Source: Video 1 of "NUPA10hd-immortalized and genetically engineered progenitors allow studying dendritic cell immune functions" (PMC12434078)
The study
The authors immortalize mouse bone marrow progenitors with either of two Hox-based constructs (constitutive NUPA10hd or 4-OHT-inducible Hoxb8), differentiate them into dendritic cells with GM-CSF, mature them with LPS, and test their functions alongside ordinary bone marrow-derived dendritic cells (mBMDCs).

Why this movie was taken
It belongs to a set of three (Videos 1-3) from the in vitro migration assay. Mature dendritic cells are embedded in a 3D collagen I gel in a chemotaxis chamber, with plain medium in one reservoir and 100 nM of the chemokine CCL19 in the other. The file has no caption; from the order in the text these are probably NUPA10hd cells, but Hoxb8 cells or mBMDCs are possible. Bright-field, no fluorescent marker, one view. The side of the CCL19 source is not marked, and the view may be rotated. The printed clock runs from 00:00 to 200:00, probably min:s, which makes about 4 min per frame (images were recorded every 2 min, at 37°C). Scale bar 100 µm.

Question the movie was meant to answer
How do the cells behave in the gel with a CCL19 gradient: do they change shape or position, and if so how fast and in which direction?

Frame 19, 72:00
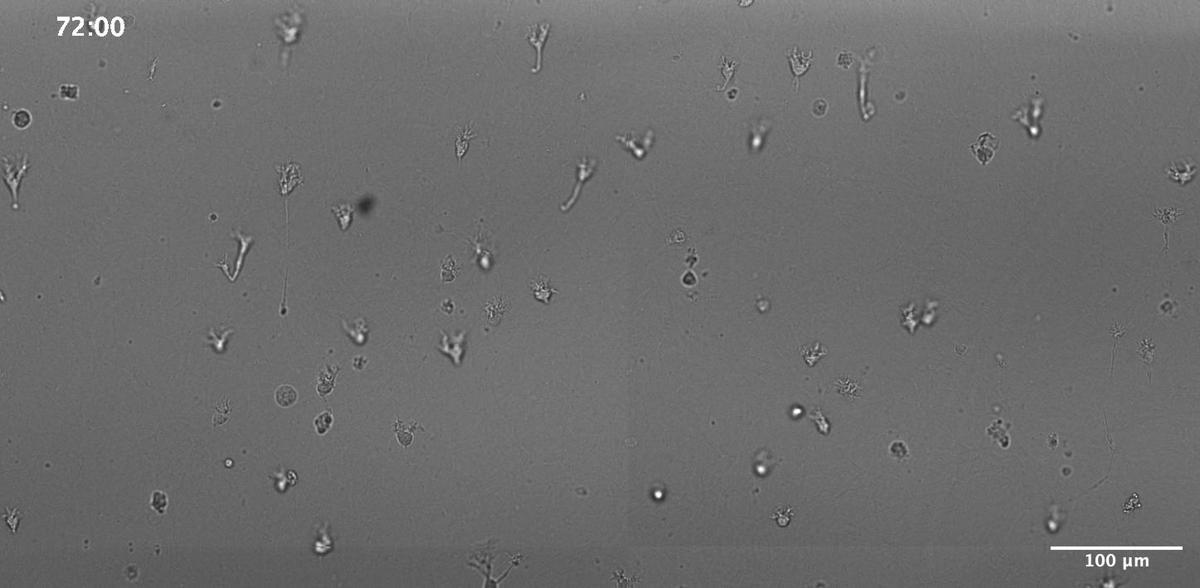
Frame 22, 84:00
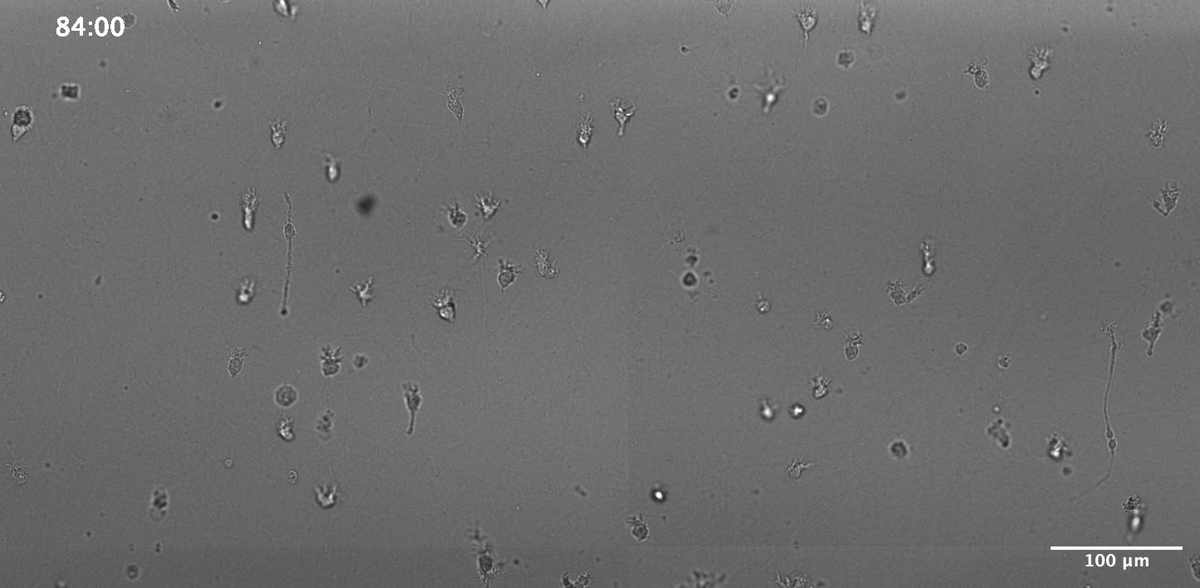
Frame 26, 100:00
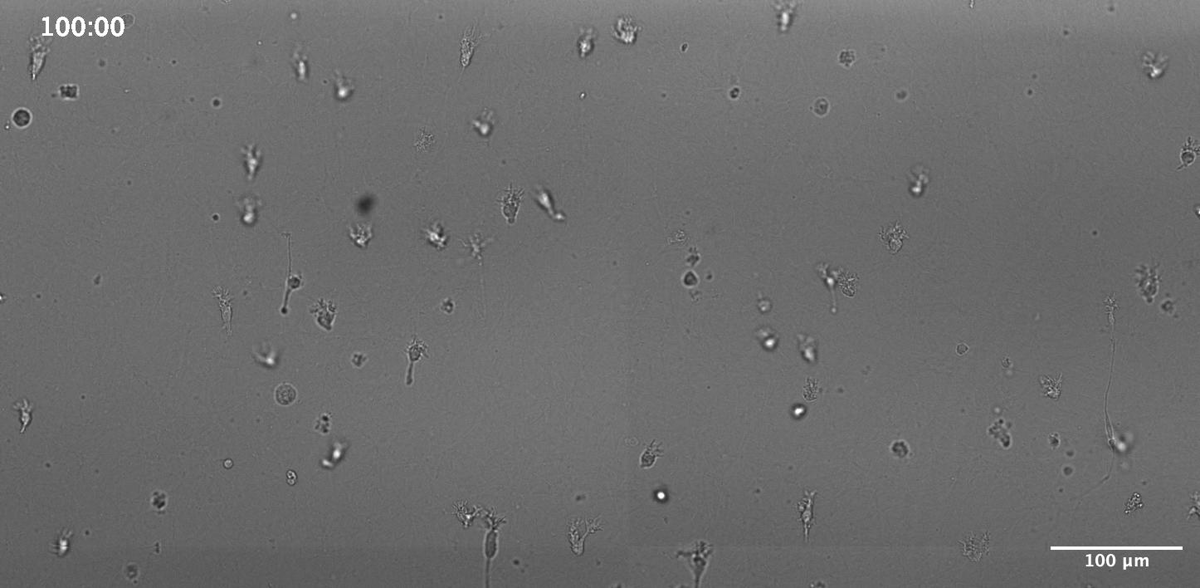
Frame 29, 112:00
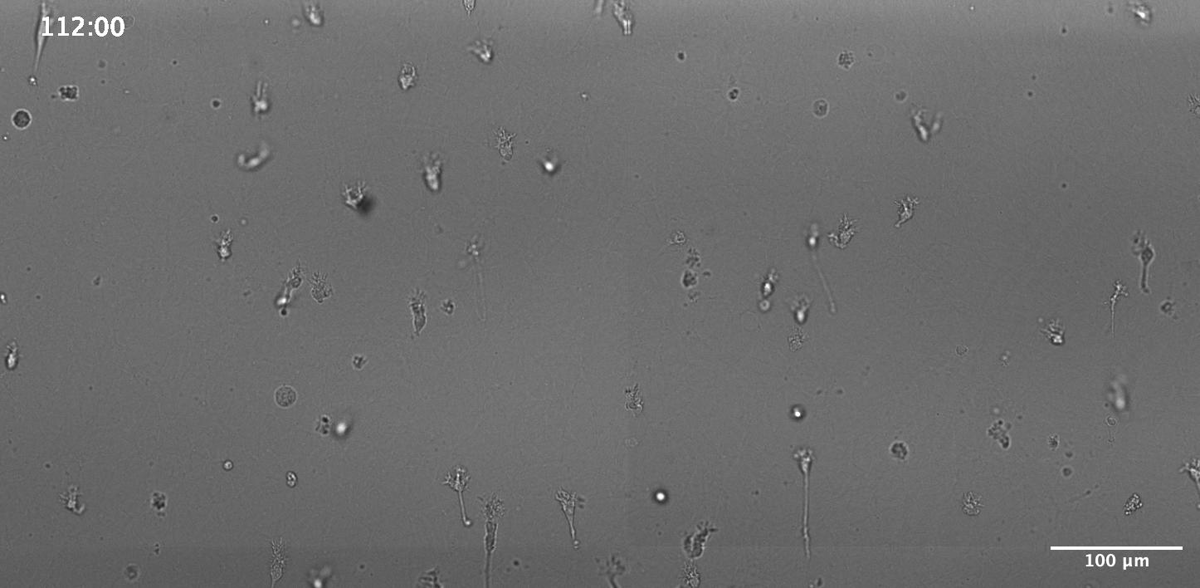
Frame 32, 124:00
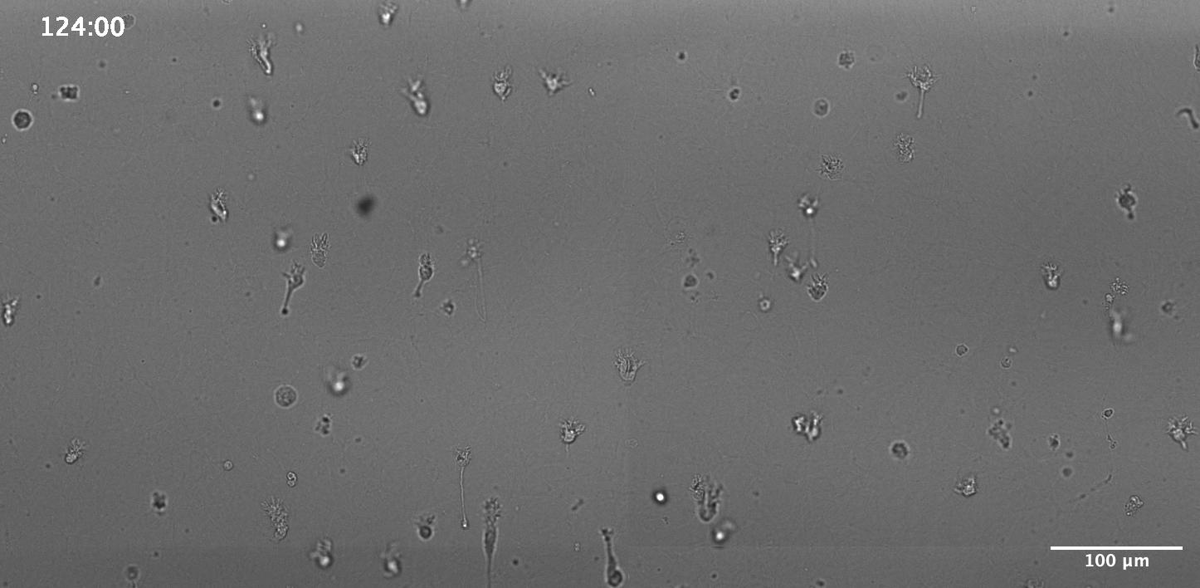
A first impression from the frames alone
An anchored cell loses its front, slides about 65 µm toward its tail, then rebuilds a front in the original heading. Frames: the cell is stretched about 100 µm from a fixed bead. As a follower crosses its front and leaves, its body slides back and the front collapses. A short ruffled front facing the shared heading returns by 112:00. Knowledge: CCR7 biases actin at the front and myosin II contracts the rear. Inference: front grip failed while rear grip held, so the body recoiled without the cell re-orienting. A passing cell could have caused this by breaking the front's hold on collagen, by depleting CCL19 locally or by contact signalling. Cell-cell contact dislodging a front is not part of the usual account of single-cell DC chemotaxis.

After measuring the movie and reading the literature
Tail-stuck dendritic cell slips back, then restarts
A dendritic cell whose tail is stuck to a particle stretches to about 120 µm, slides its body about 60 µm back along its tail over roughly 20 minutes as another cell overtakes it, and regrows a front in the same direction; a cell in another movie does the same with no cell overtaking it.

Untested first: the movies have no z-stacks, no actin, myosin or collagen signal and no chemokine-free control, so the cause of the slip is inferred.

What is seen. One dendritic cell is held by its tail at a fixed particle. For over an hour it stretches in the shared heading until its front is about 121 µm away at frame 18. A follower moves along the same line, overlaps its front in frames 18-20 and goes ahead. The anchored body slides from 84 to about 22 µm from the particle, roughly 62 µm in 20-24 min. A short front facing the old way is back at frame 28.

Two details matter. The body had begun to move back while the cells still overlapped. And the front did not simply let go: a thin forward strand kept its tip in place for frames 23-27 while the body moved off. The slide was slow and decelerating.

Does it need the passing cell? No. In Video 3 one anchored cell, with no motile neighbour at its front, shows the same bare forward strand, drops about 63 µm and rebuilds its front, and shortens again later. These are the only two strictly clean cases; other uncrossed slips have a neighbour nearby or an unseen front. My automatic neighbour-distance test failed on static debris, so this rests on the images.

Could contact help? In a hand count of 9 anchored cells and 256 cell-frames, 3 of 7 shared fronts were followed by a setback of 15 µm or more, against 0.4-1.2 expected, P = 0.008-0.12. Only 1 of 7, the reported cell, fell beyond its pre-contact position, which chance explains well (P = 0.33-0.69). The count is unblinded and post hoc. A raised chance of slipping is therefore possible but not shown. Identity exchange during the merged frames is also not excluded.

Best account. A tail that will not detach sets up a tug-of-war; when the forward protrusion loses, the body returns toward the tail and a front restarts. The source paper mentions only general protrusion and retraction and plots average speed and direction; its legends suggest Video 1 shows ordinary bone marrow-derived cells. The nearest paper opened (Kopf 2020) describes protrusion retraction, repolarization, and long cells when retraction or de-adhesion fails. What is left as new is the slip-and-restart of an untreated tail-held cell: a modest mechanical behaviour, with contact as the weak part.

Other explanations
1. Sharing a front with another cell helps trigger the slip (about 25% that it contributed to this event). Hand count over 9 anchored cells and 256 cell-frames: 7 front crossings or sharings, of which 3 were followed by a setback of at least 15 µm (main f18-25; Video 2 lower cell f28-32, y≈450 to 475; Video 3 f8-13, where the joint front at y≈45 gives way to y≈85), and only 1 of 7 (the main cell) fell beyond its pre-contact position.
For: with 4-6 uncrossed slips as base rate, 0.4-1.2 slips would be expected; P(3 or more) = 0.008-0.12.
Against: for the single slip beyond pre-contact position P(1 or more) = 0.33-0.69. Four crossings gave no setback of 15 µm: Video 2 lower f22-24 (about 14 µm), Video 2 upper f24-27, main cell near (490,530) at f24-27 and at f41-47. The count is unblinded, post hoc, and cells are not independent. Joint fronts at y≈45 may belong to the companion.
Also for: a Video 2 upper cell sets back about 23 µm at f36-39 just after a round cell nearly touches its front at f35-36; I had first read this as contact-free. Moving it would lower the base rate.

2. Local CCL19 depletion by the follower (about 2%). No re-orientation; contact-free slips occur.

3. Identity exchange on the tether during the merged frames f18-19 (about 7%). Tether continuity argues against it; bright-field cannot exclude it.

4. Artefact, drift or focus (about 1%). The particle stays fixed and in focus.

Variant of the main account, not a separate share: temporary polarity reversal. A small body projection and thick rear at f22-24 favour it; no sustained rear-facing ruffle is seen.

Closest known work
Nearest: PMC7265309 (Kopf 2020, opened in passages). Same: mature DCs in CCL19 gradients including collagen gels; local microtubule loss collapses a protrusion and the cell repolarizes; actomyosin retracts protrusions; poor retraction or de-adhesion gives long, entangled DCs; nocodazole-treated DCs oscillate. Left as new: the slip-and-restart of an untreated, tail-held DC with unchanged heading, and any link to overtaking cells; neither was found in the passages read.

PMC12456409 (galectin-9, 2025, opened in passages). Same: failed rear retraction in DCs in 3D collagen while the front keeps its speed. Differs: no front loss or slide back in the passages read.

PMC2927909 (contact inhibition of locomotion review; search abstract only). Same: protrusions collapse on contact. Differs: cells normally change direction, which does not happen here.

PMC6863396 and PMC9395945: abstracts only, background.

Nine searches of open PMC; absence there is not proof of absence.

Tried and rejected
- Fast elastic snap-back: not seen in this cell; about 5 falling to 2.7 µm/min. The Video 2 cell at f43-45 is much faster, so speed is not uniform.
- Complete loss of front grip: rejected; a forward tip stays fixed f23-27.
- Slip only after crossing: rejected by the Video 3 cell.
- Video 2 upper cell f36-39 as a contact-free slip: withdrawn after a check, as a round cell nearly touches its front.
- Automatic measures: widest-row positions fail when cells overlap (after about f18). Nearest-neighbour gaps in a check were 2-5 µm for the Video 3 cell even where nothing motile is visible; they appear to count static debris or texture, and for the main cell they missed the merged follower. So that measurement failed as a test and distances are by eye.
- Main-movie tethered cells near (315,525) and (410,560): stretch, then release their tails, with no slip.
- Tail contact alone: the long Video 3 cell carries cells along its tail for many frames while its front advances.

